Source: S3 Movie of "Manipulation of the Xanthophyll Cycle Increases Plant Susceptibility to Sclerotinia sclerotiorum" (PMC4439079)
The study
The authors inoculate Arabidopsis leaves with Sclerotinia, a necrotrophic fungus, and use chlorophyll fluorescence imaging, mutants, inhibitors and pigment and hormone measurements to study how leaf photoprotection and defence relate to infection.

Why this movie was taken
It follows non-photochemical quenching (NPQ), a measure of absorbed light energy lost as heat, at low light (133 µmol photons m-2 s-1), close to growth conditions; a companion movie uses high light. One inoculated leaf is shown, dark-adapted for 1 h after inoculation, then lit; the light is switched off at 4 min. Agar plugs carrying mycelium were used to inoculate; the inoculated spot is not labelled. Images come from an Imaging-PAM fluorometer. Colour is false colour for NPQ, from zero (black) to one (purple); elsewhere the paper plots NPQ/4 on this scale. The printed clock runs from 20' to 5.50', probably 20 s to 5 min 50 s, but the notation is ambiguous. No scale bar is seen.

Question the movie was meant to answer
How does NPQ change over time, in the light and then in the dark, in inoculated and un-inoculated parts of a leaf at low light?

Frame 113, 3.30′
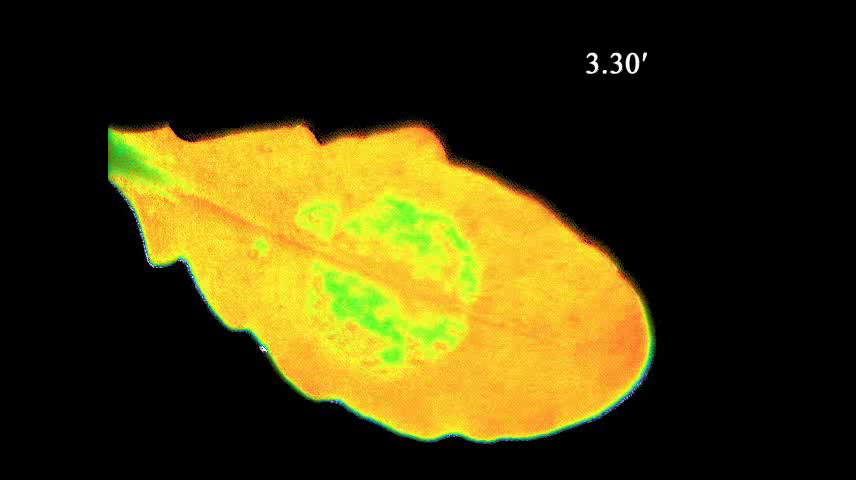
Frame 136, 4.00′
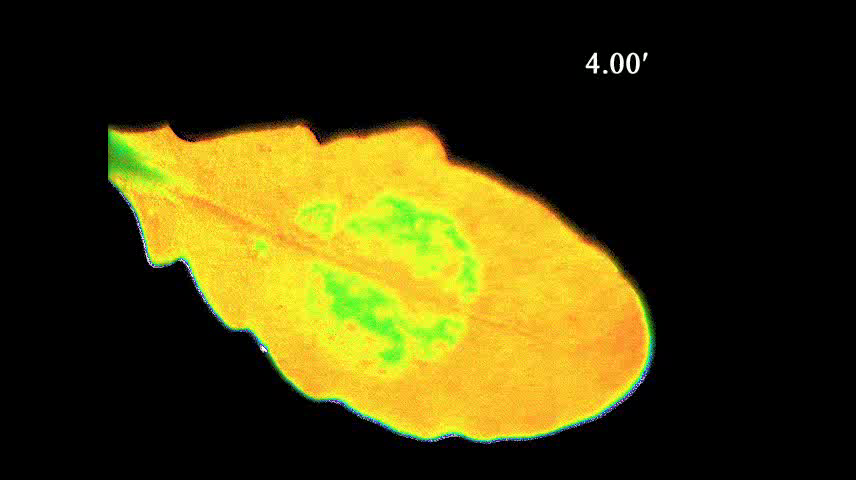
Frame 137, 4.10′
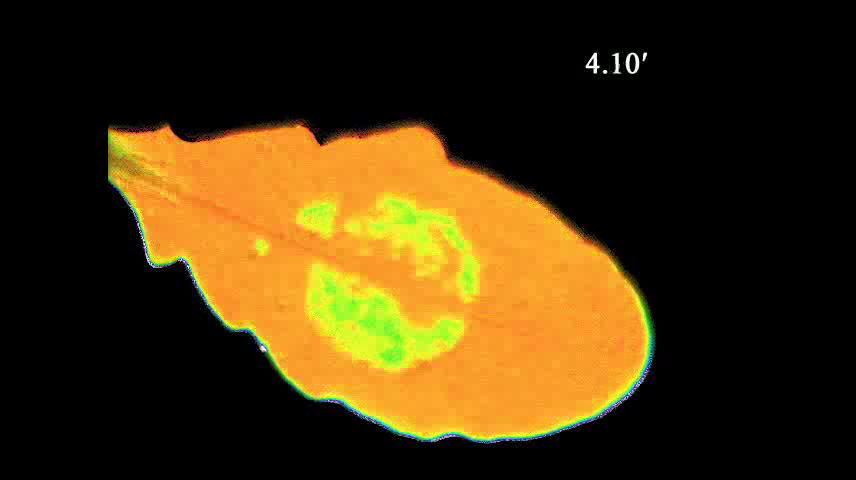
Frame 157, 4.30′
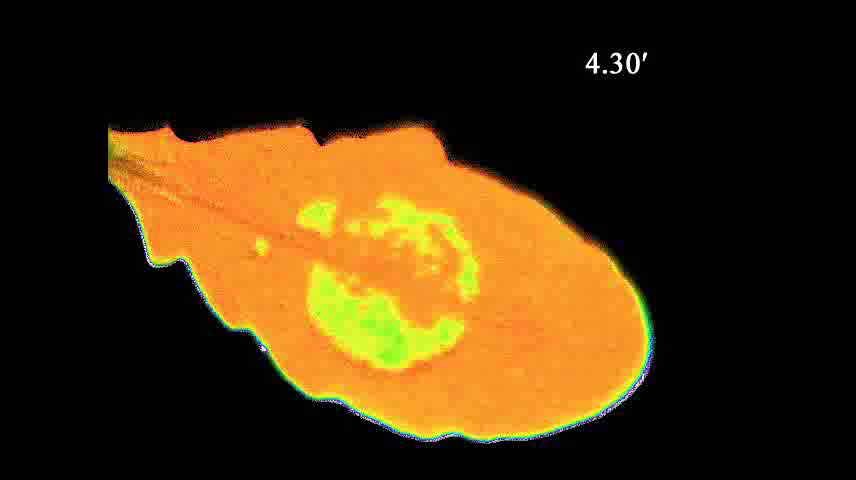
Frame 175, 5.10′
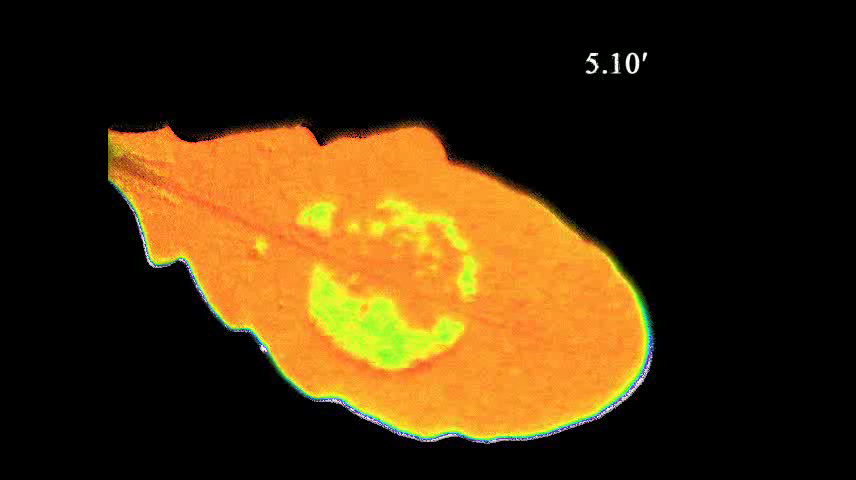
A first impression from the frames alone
Crescent NPQ rises in the first 10 s of darkness while the rest of the leaf falls. Seen: at 4.00 the crescent is only moderately quenched with scattered low points. At 4.10 it is more uniformly and slightly more strongly quenched, and it stays so to the end of that reading, while the blade and early-leading patches drop. A shared gain change cannot move neighbouring tissues in opposite directions. Established: without electron transport the gradient normally drains and quenching falls. Inference: something lowers maximal fluorescence when light stops. Options include ATP hydrolysis pumping protons back, external acid no longer opposed, continued de-epoxidation in an acidic lumen, or a dark redox change in a plastoquinone pool fed by stressed metabolism.

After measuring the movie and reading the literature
Damaged leaf patch quenches slightly more at light-off
In the one low-light infected leaf shown, the slowest-responding crescent of the inoculated patch shows a small extra rise in apparent heat-loss quenching within 10 seconds of the lamp going off and then holds it, while the rest of the leaf relaxes; the cause is untested.

No raw fluorescence is available across light-off, so the cause of what follows is untested; only the observation is confirmed, in one crescent of one leaf.

An Arabidopsis leaf inoculated with Sclerotinia was lit at low light and darkened at 4 min. Within the inoculated disc, a crescent that lagged behind everything else in the light quenches slightly more at light-off, while its neighbours relax.

The pixels support this. Selecting the crescent only by low quenching at 40-60 s, its hue goes from 62.2 at 4.00 to 66.8 at 4.10 and stays at 67-68 to the end; 10 of 10 blocks rise. Two healthy regions and the early-leading lesion tissue drop by 12 to 17. Registration, compression, edge and averaging checks do not remove it. The step is about 0.06 NPQ, but the crescent was still climbing and that trend predicts about two fifths of it. The excess, about 0.04, rests on a single reading. A second, small late patch in the same leaf stayed flat.

The companion movies give mixed help. In high light every lesion class falls by the first dark reading, but this comes 30 s after light-off and could miss a brief step. In the S4 leaf given oxalate at pH 3, without fungus, the wound centre rises by a similar amount in the first 10 s (74 to 79) and holds, while the pH 7 leaf falls almost everywhere. Yet the whole wound hardly moves (59 to 60), its lowest strata are flat, and I placed the centre region after seeing it change. This is a partial echo, not a replicate.

The authors' view, that acid slows ATP synthase and keeps the lumen acid, would explain why the crescent fails to relax. A step upward needs more: quenching that is still forming, outside acid, reverse pumping, or a measuring effect. The last is serious. The crescent read near zero early in the light, as if its Fm had been underestimated, and pulses may close centres less fully in darkness. The paper's own DCMU and DTT curves creep up in the dark, so a dark rise of apparent NPQ does not prove a proton gradient.

The paper reports slow relaxation, leaves 4.10 out of Fig 2C, and plots an infected mean that falls. I found no description of the rise in the passages read or in seven searches. Dark NPQ rises tied to lumen acid are known in anaerobic algae. I rate this a real, small detail in one leaf with an open cause; raw Fm' and Fs around light-off would decide it.

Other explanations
Probabilities are for a substantial contribution and overlap.
1. Pulse or plastoquinone closure effect (Fm' read higher in the light than in the dark), about 0.35. For: crescent near zero or black NPQ at 20 s, and black lesion areas at low PAR in S1; step sudden then flat; infected tissue has lowered Fv/Fm (Fig 1A). Against: untested; no raw Fm'.
2. Continuation of the light-phase rise as the whole cause, about 0.25. For: predicts about 1.8 of 4.6; the last two light intervals were uneven (+3.2, +5.4). Against: rate in the first 10 s of darkness is about 2.5-fold the trend.
3. Outside acid keeping the lumen acid, about 0.2. For: S4 wound centre at pH 3, not the pH 7 leaf; the paper cites dark quenching of thylakoids in acid buffer. Against: lowest wound strata did not rise; explains holding better than a step.
4. Reverse ATP-synthase proton pumping, about 0.1. For: synthase redox inactivation takes from minutes to an hour of darkness. Against: acid lowers synthase activity in the paper.
5. Pixel artefact (drift, compression, edge mixing, gain), under 0.05: excluded by the tests in checks and by neighbours moving the opposite way. Scattered light from relaxing neighbours would lower the crescent's NPQ (inference).

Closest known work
Nearest: PMC4439079 (source, opened): shows this leaf, slower relaxation and the acid link. Left as new: only the small rise of one crescent in the first 10 s of darkness, n = 1.
PMC11596030 (passages opened): cites that NPQ rises strongly in dark anaerobic Chlamydomonas and that nigericin suppresses it; same in being a dark NPQ rise tied to lumen acid, different in organism and trigger, no light-off step.
PMC5522872 (passages opened): Arabidopsis ATP synthase dark inactivation shapes transient NPQ at dark-to-light; no light-off rise in the passages.
PMC5389811 (passages opened): plastoquinone pool not fully reduced by pulses in Nannochloropsis; bears on rival 1.
PMC6381734 (passages opened): Botrytis lesion fluorescence imaging with registration; no light-off rise in the passages.
PMC3264673 (opening of abstract only): violaxanthin cycle active in darkness under stress in a brown alga.
Seven searches gave no report of NPQ rising at light-off in a fungal lesion; they cover open-access titles and abstracts only.

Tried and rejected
Measurements against the reading: upper late island flat, 67.4 to 67.8; about two fifths of the step is trend; S2 strata all fell from 240 to 270 s (slowest 66 to 60, 26 px; a 63-px region 54 to 49), no 250-s frame; S4 wound as a whole 59 to 60 and its lowest strata flat; small ring at the wound bottom and second wound noisy (20 to 19; 28 to 31); 15% of pH 3 leaf pixels outside the wound box also rose and 73% fell, so the rise is not confined to the wound. pH 7 leaf: 1% up, 97% down.
Corrected errors: first blade region lay outside the leaf, redone; crescent first chosen using the end state, rechosen from 40-60 s only; S4 readings first labelled one step early, corrected from the printed clock.

